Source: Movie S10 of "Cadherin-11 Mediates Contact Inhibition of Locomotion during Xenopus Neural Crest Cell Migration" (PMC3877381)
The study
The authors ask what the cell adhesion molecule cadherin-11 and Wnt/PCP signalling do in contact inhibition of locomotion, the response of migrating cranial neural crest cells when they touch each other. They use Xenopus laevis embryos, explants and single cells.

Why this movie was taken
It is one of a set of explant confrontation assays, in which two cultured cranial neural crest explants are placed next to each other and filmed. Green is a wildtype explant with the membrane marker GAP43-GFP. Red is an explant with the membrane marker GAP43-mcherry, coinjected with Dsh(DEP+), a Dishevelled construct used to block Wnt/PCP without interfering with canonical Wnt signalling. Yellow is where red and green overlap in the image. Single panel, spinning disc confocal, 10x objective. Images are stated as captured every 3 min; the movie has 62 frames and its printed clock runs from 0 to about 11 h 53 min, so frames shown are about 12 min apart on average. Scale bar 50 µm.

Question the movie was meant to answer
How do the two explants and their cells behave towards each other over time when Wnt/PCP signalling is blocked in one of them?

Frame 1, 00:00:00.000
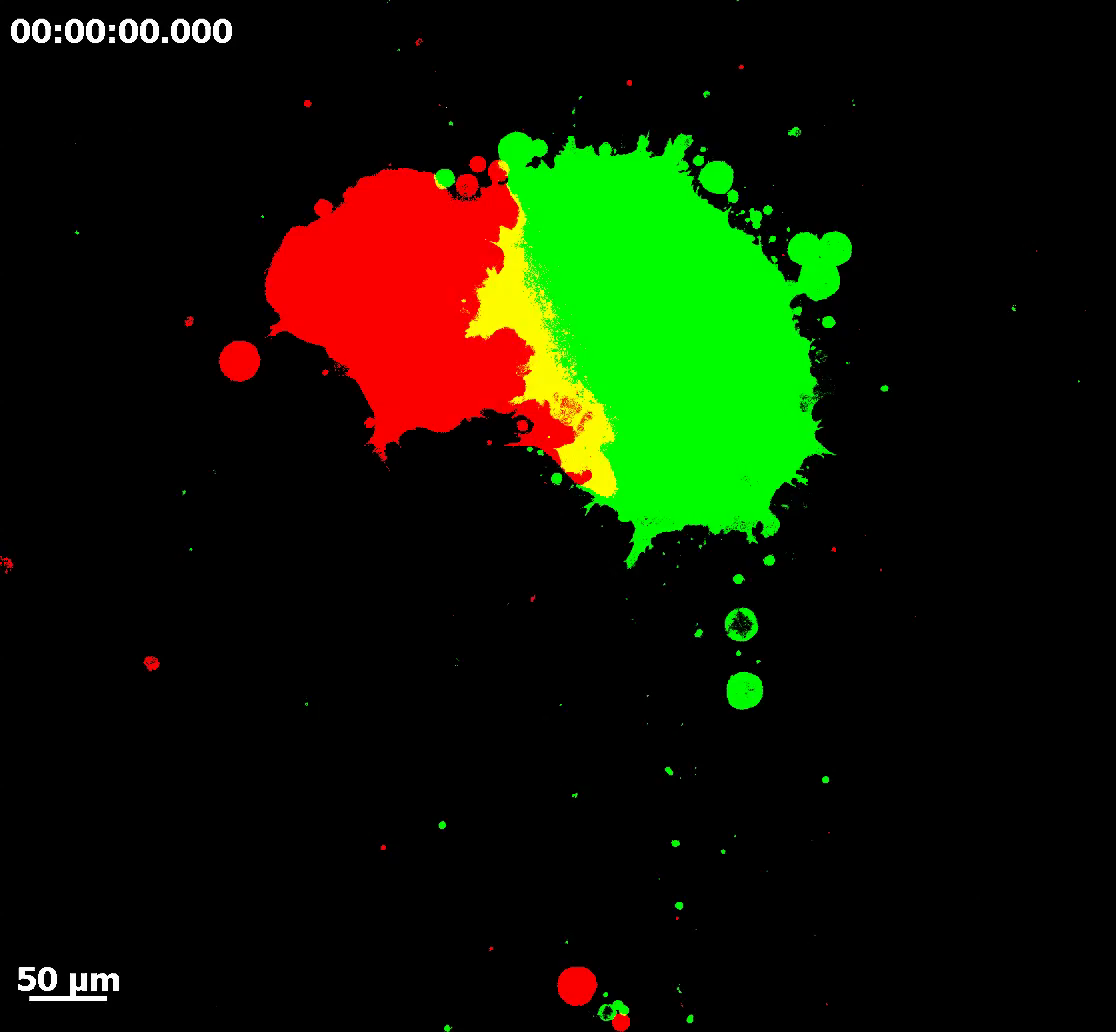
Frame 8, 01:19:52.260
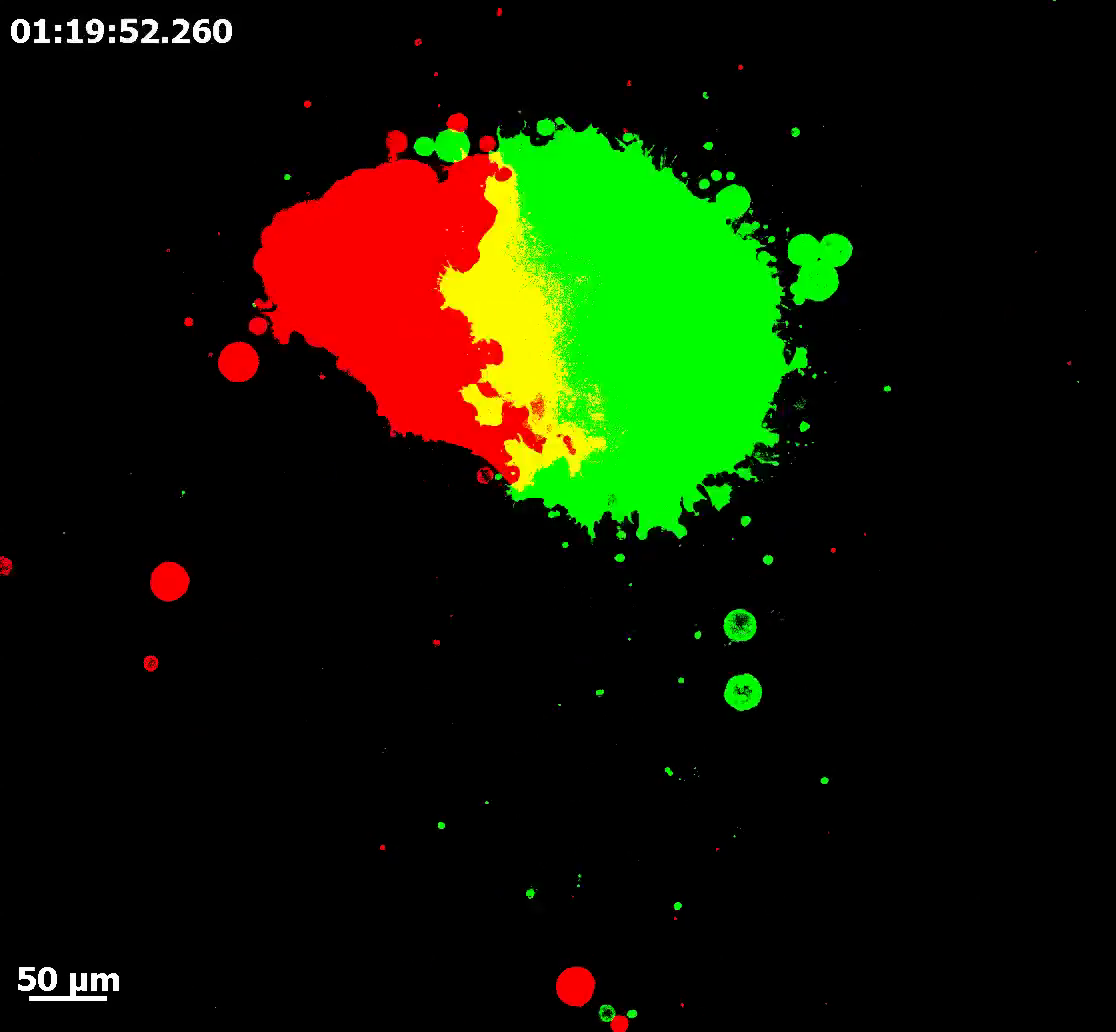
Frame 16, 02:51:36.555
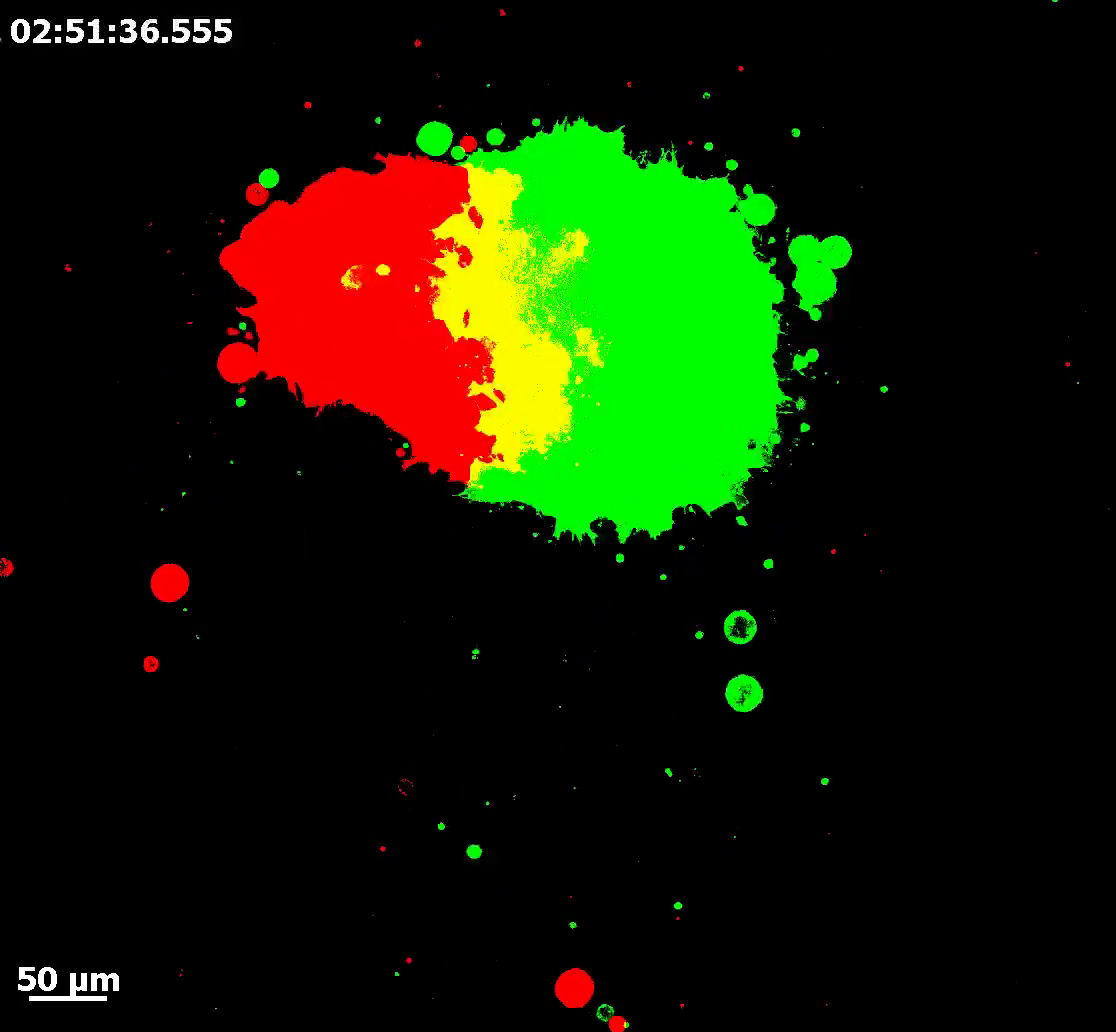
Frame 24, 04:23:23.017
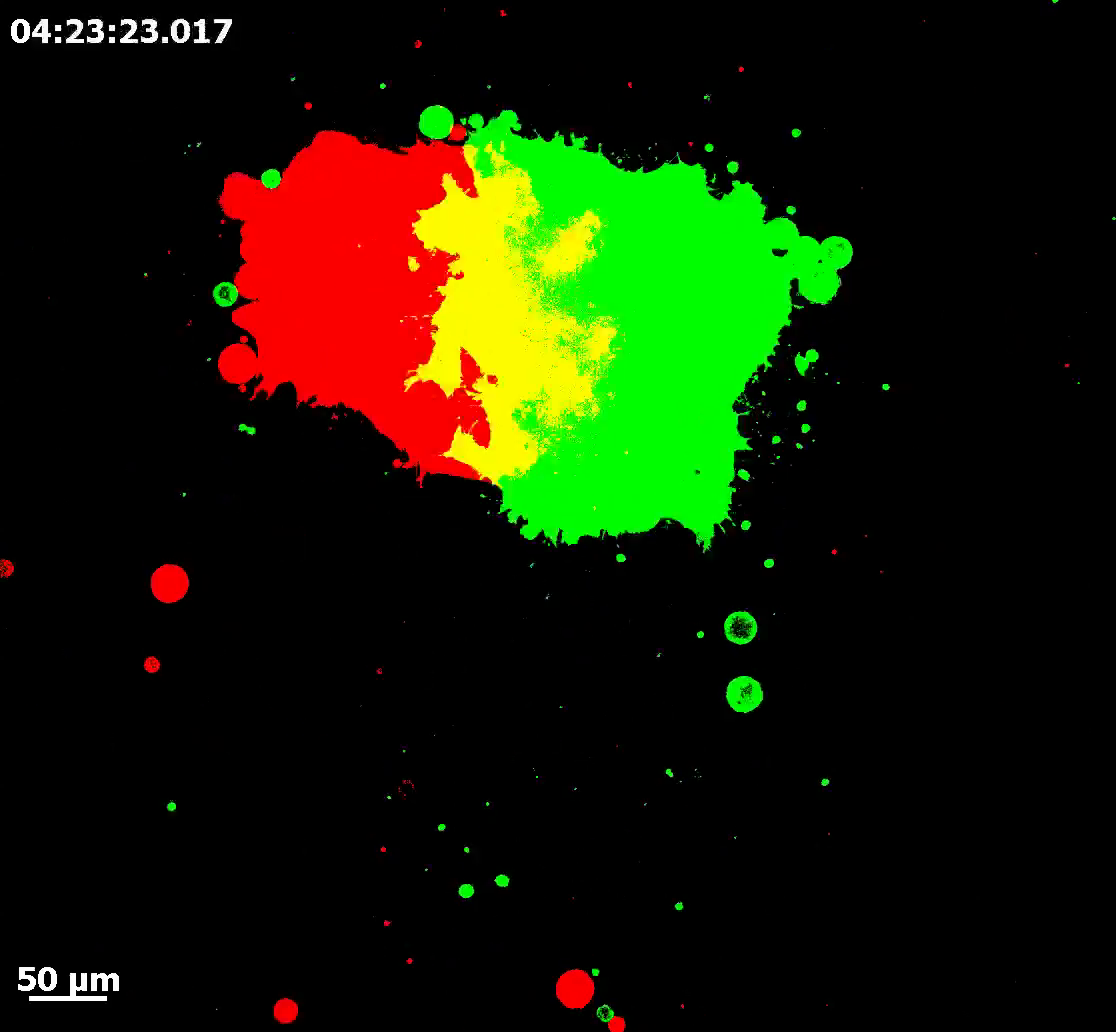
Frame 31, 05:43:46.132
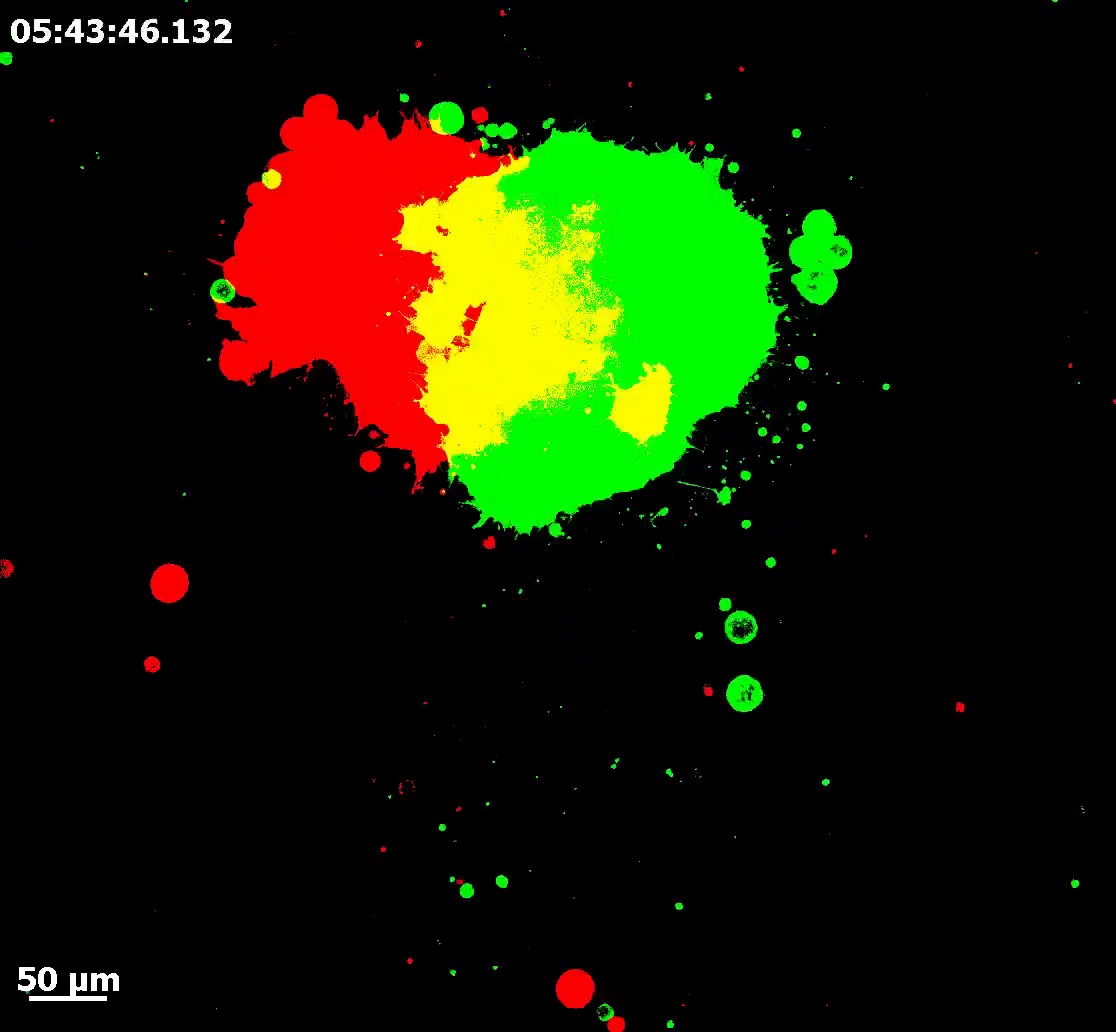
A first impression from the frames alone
The shared zone has one crisp border and one grainy border, which suggests layering rather than symmetrical mixing. Seen: the GFP front inside Dsh(DEP+) territory is sharp and lobed for most of the movie. The deepest mCherry border inside wildtype territory is often a grainy, graded fringe. The breakaway mCherry group and the later mCherry island have sharper, sometimes spiky outlines, so the marker itself does not always give a fuzzy edge. Inference: much of the shared zone may be wildtype cells crawling on the substrate beneath a thicker or raised Dsh(DEP+) mass, whose blurred light spreads over the wildtype side. Only some mCherry cells may then have truly invaded in the same plane. A large overlap area would overstate two-way mixing. Marker intensity and thresholding could also produce the texture.

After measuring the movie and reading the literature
Invading explant's inner edge looks grainy, cause untested
In one filmed pair of overlapping neural crest explants, the signal-blocked tissue's edge is speckled inside the normal tissue while the normal tissue's edge stays crisp, which may mean the two are partly stacked rather than mixed, but no depth images exist to test that.

When neural crest cells lose contact inhibition, two explants side by side overlap, and overlap is usually read as invasion. The tests that would show layering (z-stacks, unsaturated channels, a marker swap, replicate pairs) cannot be run on these files, so what follows is a texture seen in one explant pair and an untested cause.

Seen: the wildtype edge inside Dsh(DEP+) territory is crisp and lobed, whereas the Dsh(DEP+) edge inside wildtype territory breaks into speckle. Roughness is 4.68 for the mCherry inner edge and 1.97 for the GFP inner edge, red higher in 16 of 16 frames, while mCherry on bare substrate scores 1.61. The cut-off does not matter. Transition width, however, did not separate the edges: GFP was wider in 5 of 10 frames.

The speckle is one or two pixels wide and does not carry over between frames, even at 3 min in Movie S6. It is noise on a weak mCherry signal pushed to full brightness. That fits out-of-focus cells, but also dim or sparse cells in the plane.

Other movies are mixed. The Xcad-11 morphant pair shows the same polarity in 19 of 19 frames, with sharp wildtype filopodia, yet its mCherry is rough on bare substrate too (2.61). Wildtype shows red rougher in 4 of 12 frames, dn-Xcad-11 in 8 of 18, and dn-RhoA in 12 of 15 but with both edges smooth. The rescue is not testable. Early in the dn-Xcad-11 movie green is the grainier (11 of 11 frames, mostly slightly), so the fringe is not simply a property of mCherry.

Partial stacking remains the leading inference, at about even odds. Red-only patches are at most 2.2% of the deep overlap, but this test is weak: a spiky mCherry island that leaves the front at frames 28-30 is in focus while fully covered by green in frames 30-34. Saturated or blurred green can therefore cover in-focus red. The same island argues against wildtype lying under Dsh(DEP+) throughout.

The paper scores yellow area as invasiveness, and Figure 3D shows fringe and island alike as yellow. I found no discussion of depth there or in the passages read of two later papers using the assay. Scarpa 2015, the nearest, compares boundary straightness between explant types, not the two edges of one overlap. Grainy zones equal about a fifth of the overlap early on, in this pair only. The paper's contrast, 31.9% against 13.1%, is not overturned. This is a modest caution about a projected-area index.

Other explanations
(a) Dim or sparse mCherry cells in the plane (mosaic expression), turned to speckle by display scaling: about 30%. For: saturated display; sharp in-focus red tip within the fringe zone. Against: crisp red border on bare substrate at the same setting, and a smoother red inner border in S5 (2.17; median contact 132 px). (b) Lateral haze from a tall mCherry dome with no mCherry cells above wildtype: about 13%. For: would give a diffuse skirt. Against: outer rim not hazy, but it may lie further from the dome, so not excluded; lobes advance with time. (c) GFP bleed-through: about 2%; red >40 far inside green is 2.4e-4 of pixels in S10 (2.7e-3 in S6), background 1e-5, so not zero but small, and the fringe stays joined to red territory. (d) Compression alone: about 5%; faint one-channel outlines exist, but only one of two similarly encoded borders is grainy.

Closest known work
Nearest opened: PMC4552721 (Scarpa 2015, passages): the same kind of explant overlap assay on thresholded images, read as intermixing, with high-resolution boundaries straighter in migratory than premigratory explants. Same: assay and boundary shape as a readout. Left as new: comparing the two borders of one overlap within a pair, as a hint of stacking. PMC3877381 (source, opened): overlap read as invasion. PMC6113226 (passages): overlap read as invasion in TBC1d24 morphants; no depth in passages read. PMC8431534, PMC12083869, PMC5536867, PMC3773336: abstract openings only. Carmona-Fontaine 2008, the original assay, was not found. That overlap can mean cells crawling over or under each other is established knowledge, recalled and not opened.

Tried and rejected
Transition width: did not discriminate; GFP wider in 5 of 10 frames. Signal beyond the solid border: red > green in 12/12 S10 and 13/13 S6 frames, but also in 5/7 S5 (medians 13.78 v 14.40) and 9/10 S11, so not specific. Red-only area: lacks power, as the island shows. First roughness run gave no output, rerun as a check. Bleed-through rejected for S10; cut-off dependence rejected. S11's GFP edge looked hazy by eye but was smooth by roughness (1.52), so not used.

